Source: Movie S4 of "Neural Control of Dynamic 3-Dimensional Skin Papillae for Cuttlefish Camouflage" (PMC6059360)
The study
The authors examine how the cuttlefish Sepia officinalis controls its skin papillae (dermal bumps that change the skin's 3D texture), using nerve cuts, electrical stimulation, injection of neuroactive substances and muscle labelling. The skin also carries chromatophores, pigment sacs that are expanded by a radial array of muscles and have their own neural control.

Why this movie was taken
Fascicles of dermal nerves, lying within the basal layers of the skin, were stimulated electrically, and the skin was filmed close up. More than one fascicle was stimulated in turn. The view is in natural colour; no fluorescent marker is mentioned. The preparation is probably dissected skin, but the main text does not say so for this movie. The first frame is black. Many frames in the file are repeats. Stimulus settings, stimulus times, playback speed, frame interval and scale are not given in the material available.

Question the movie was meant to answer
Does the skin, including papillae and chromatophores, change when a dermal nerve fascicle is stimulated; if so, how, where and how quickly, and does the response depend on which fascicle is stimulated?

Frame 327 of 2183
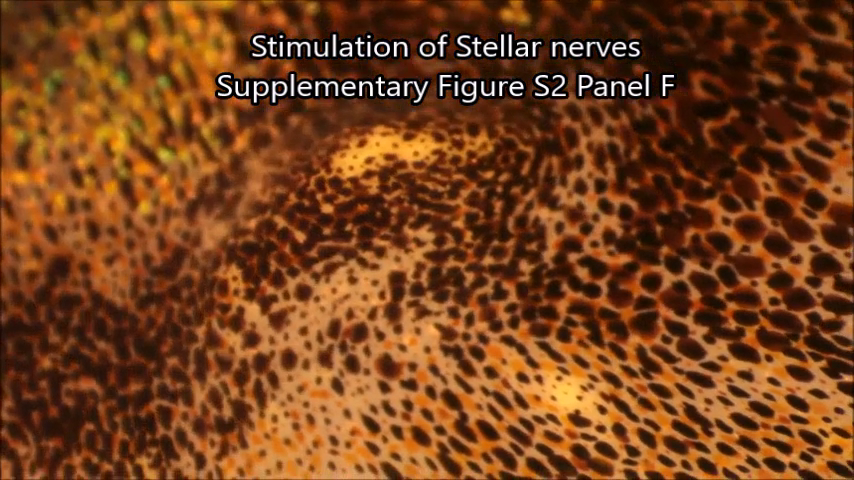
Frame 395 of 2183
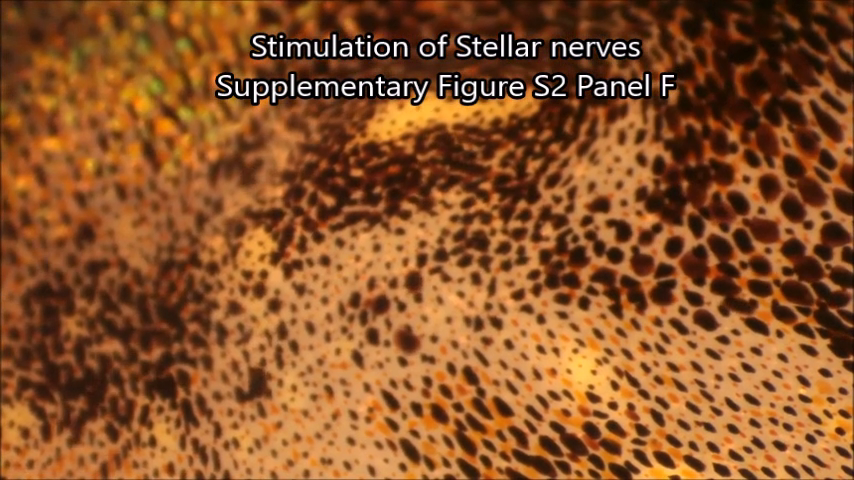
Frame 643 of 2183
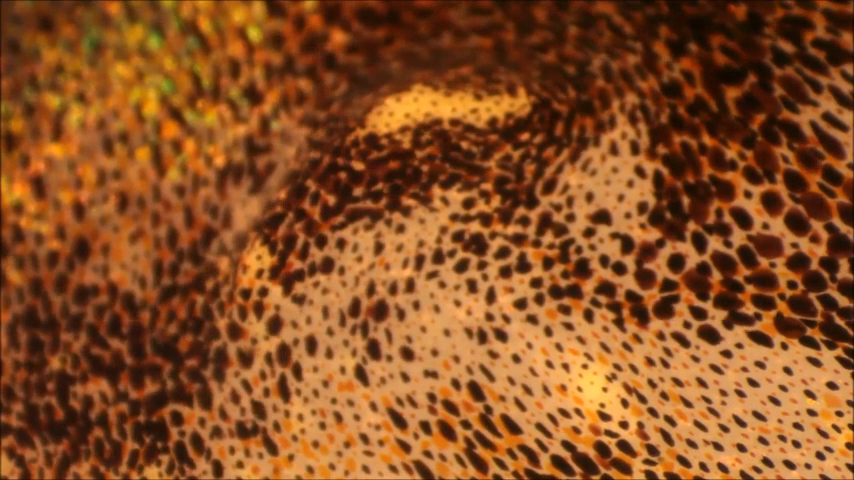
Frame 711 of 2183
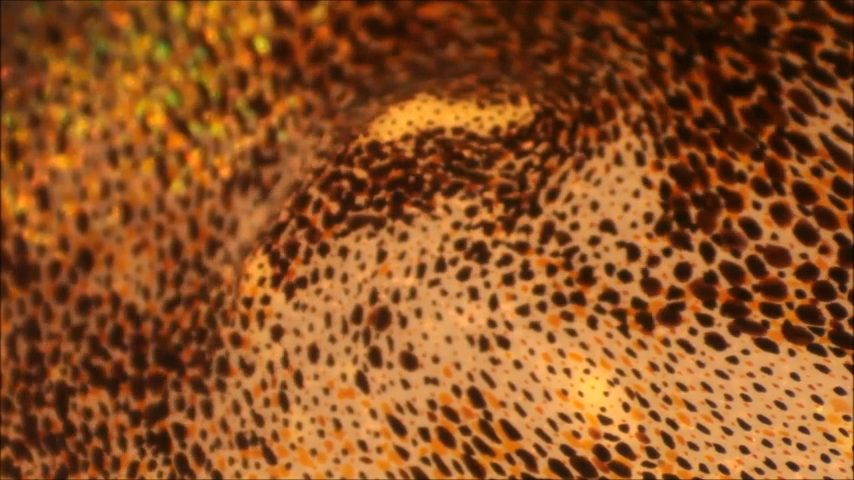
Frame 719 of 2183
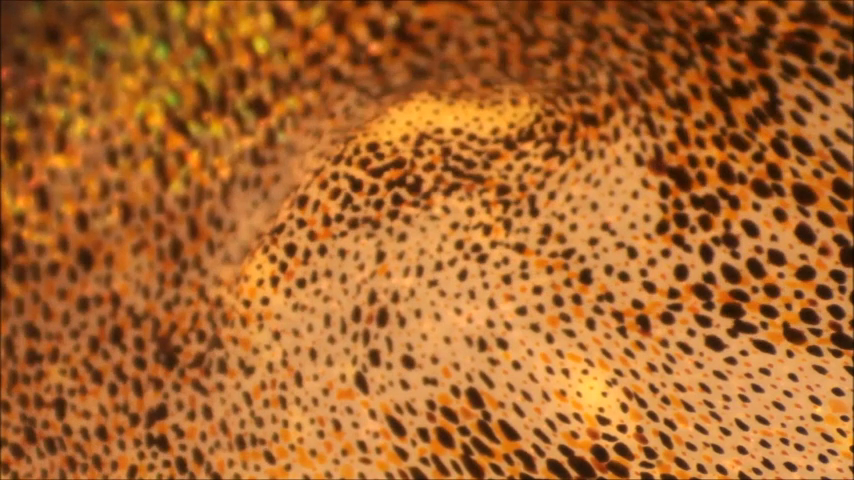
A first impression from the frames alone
The same side of the skin loses its resting chromatophore tone during drive in both trials. Seen: broad brown sacs below and right of the papilla (315-327) are small dots by 380-395, while the upper face, flank and left skin are still dark. After the cut the belt is again broad and crowded at 919-955. It thins after the second onset (999-1168) and is dots by 1281-1299, while left-hand skin stays dark. In both trials some skin therefore goes paler than rest during the apparent drive, although the excited patches differ. Inference: this could be an active relaxing pathway (serotonin retracts sacs in this species, as the notes cite), block or fatigue of tonic firing, or lateral peripheral suppression. Recurrence makes a one-off dropout less likely. The trial 2 loss is slower and stepwise, so the two trials may not share one mechanism.

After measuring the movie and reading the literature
Nerve stimulation pales skin beside the darkened patch
When one small cuttlefish skin nerve was stimulated, pigment spots in part of the skin swelled while 29 of 31 tracked neighbouring spots, broad at rest, shrank within dozens of frames, in skin that was not bunched up; why they shrank is unknown.

Cause is untested: no sham, blocker or frequency series exists in the files, and each fascicle has one trial with stimulus times inferred from the skin.

Driving a chromatophore nerve should spread pigment sacs and darken skin. In the first trial the papilla, its upper right and the left skin did darken. In a wedge at lower right, sacs already broad at rest shrank. Of 31 followed, 29 were smaller by frame 393 and 20 had less than half their area. Summed area fell to 0.57 by 333 and 0.26 by 393. In the same frames 19 of 20 sacs just above grew, so focus or exposure is a poor explanation, and the result holds over five darkness thresholds.

The authors saw blanching when they drove the fin connective, and left open passive bunching or active inhibition. In this wedge skin area rose 8-11%, and 23 of 24 sacs in locally uncompressed skin still fell below 0.75x. Bunching is therefore unlikely here. I claim this for one wedge only.

The time constant was 12.5 frames, slower than the 6-8 frames of driven sacs at apparent offset, but of the same order. Tone had not returned 200 frames later.

The second trial is not a clean repeat. The belt loses nearly all brown area, but 24 of 25 sacs in its left lower part first grew, and in the other three patches about half did. Skin there shrank to 0.69-0.86 in area. Fatigue and bunching may both contribute. The first reader was right about loss of tone on the same side and right to doubt one mechanism, but missed the early excitation and compression. Figure S2F pictures this second paling without describing it.

Abrupt paling also occurs in Movie S2A with nerve a, with bunching, and not with nerve b.

Silenced or blocked tonic axons lead (0.45): six of 31 wedge sacs rose briefly before shrinking. Serotonin-like relaxing fibres follow (0.3): most wedge sacs did not rise first, the loss lasted, and injected serotonin inhibits chromatophores. Squid work cited in PMC3069962 found inhibition on central, not pallial nerve, stimulation. Older squid papers could not be read, so priority is uncertain.

A telling test would film the same wedge at full rate with graded frequency and sham, then with serotonin receptors blocked.

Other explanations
(B) Active relaxing fibres, serotonin-like (0.3). For: most wedge sacs had no first rise; tone stayed lost for 200 frames after offset; injected serotonin gave chromatophore inhibition (Table S1; pale flank 20 min after injection in Figure 3F). Against: those are high doses over minutes; 6 of 31 sacs rose first; neighbours stay broad; in trial 2 orange looks broad while brown shrinks; no blocker test.
(C) Passive bunching, one option the authors give for Movie S2A: 0.08 for trial 1, where 24 of 31 sacs lay in uncompressed skin. About 0.3 as a contributor in trial 2, where skin area fell to 0.69-0.86 in three of four patches.
(D) Fatigue of driven sacs: likely in trial 2 where 24 of 25 left-lower sacs first rose; weak for trial 1.
(E) Lateral peripheral inhibition (0.07): not tested.
(F) Spontaneous paling, focus or exposure (0.07): the wedge was steady before onset, neighbours grew in the same frames, and the brightest pixels became dimmer (248 to 221), which would make the threshold count darker, not paler. With one trial and no sham, coincidence is not excluded. Figure 3A shows a dark patch looking paler 2.5 min after seawater, so slow drift in such skin is possible.
(G) Different skin in view: excluded for trial 1 by tracking.

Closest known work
Nearest: PMC6059360 (opened, source). Same: blanching during nerve stimulation, with passive or inhibitory causes proposed. Differs: other nerve, and there with bunching, no sac tracking. Left as new: in a dermal fascicle trial, followed sacs relax in uncompressed skin beside sacs that expand. 
PMC3069962 (opened, passages): squid; cites Dubas et al. 1986 that driving the posterior chromatophore lobe at high frequency gave inhibition, not obtained from the pallial nerve; denervated chromatophores enlarged over 6 days. Differs: that inhibition is central, here drive is peripheral. 
PMC13345625 (opened, passages): Sepia and Euprymna motor units, relaxation slower than expansion and consistent with passive recoil; no electrical stimulation passage found. 
PMC5474490 (opened, passages): electrical coupling and peripheral waves. 
Florey 1966 and Florey and Kriebel 1969 are cited there but could not be read and may already describe this.

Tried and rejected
Fixed-window dark fraction is not trusted alone because skin moves. Trial 2 single-sac ratios suffer from merging and late track loss; counts are given only to 1049, and pigment area inside moving outlines is preferred later. My earlier statement that the far right had no excitation was too strong: group dark area fell, but 13 of 27 sacs rose above 1.25x, some perhaps by merging. A clean repeat of trial 1 in trial 2 is rejected. Bunching does not account for the trial 1 wedge. Searches with six wordings gave no report of paling on dermal fascicle stimulation.

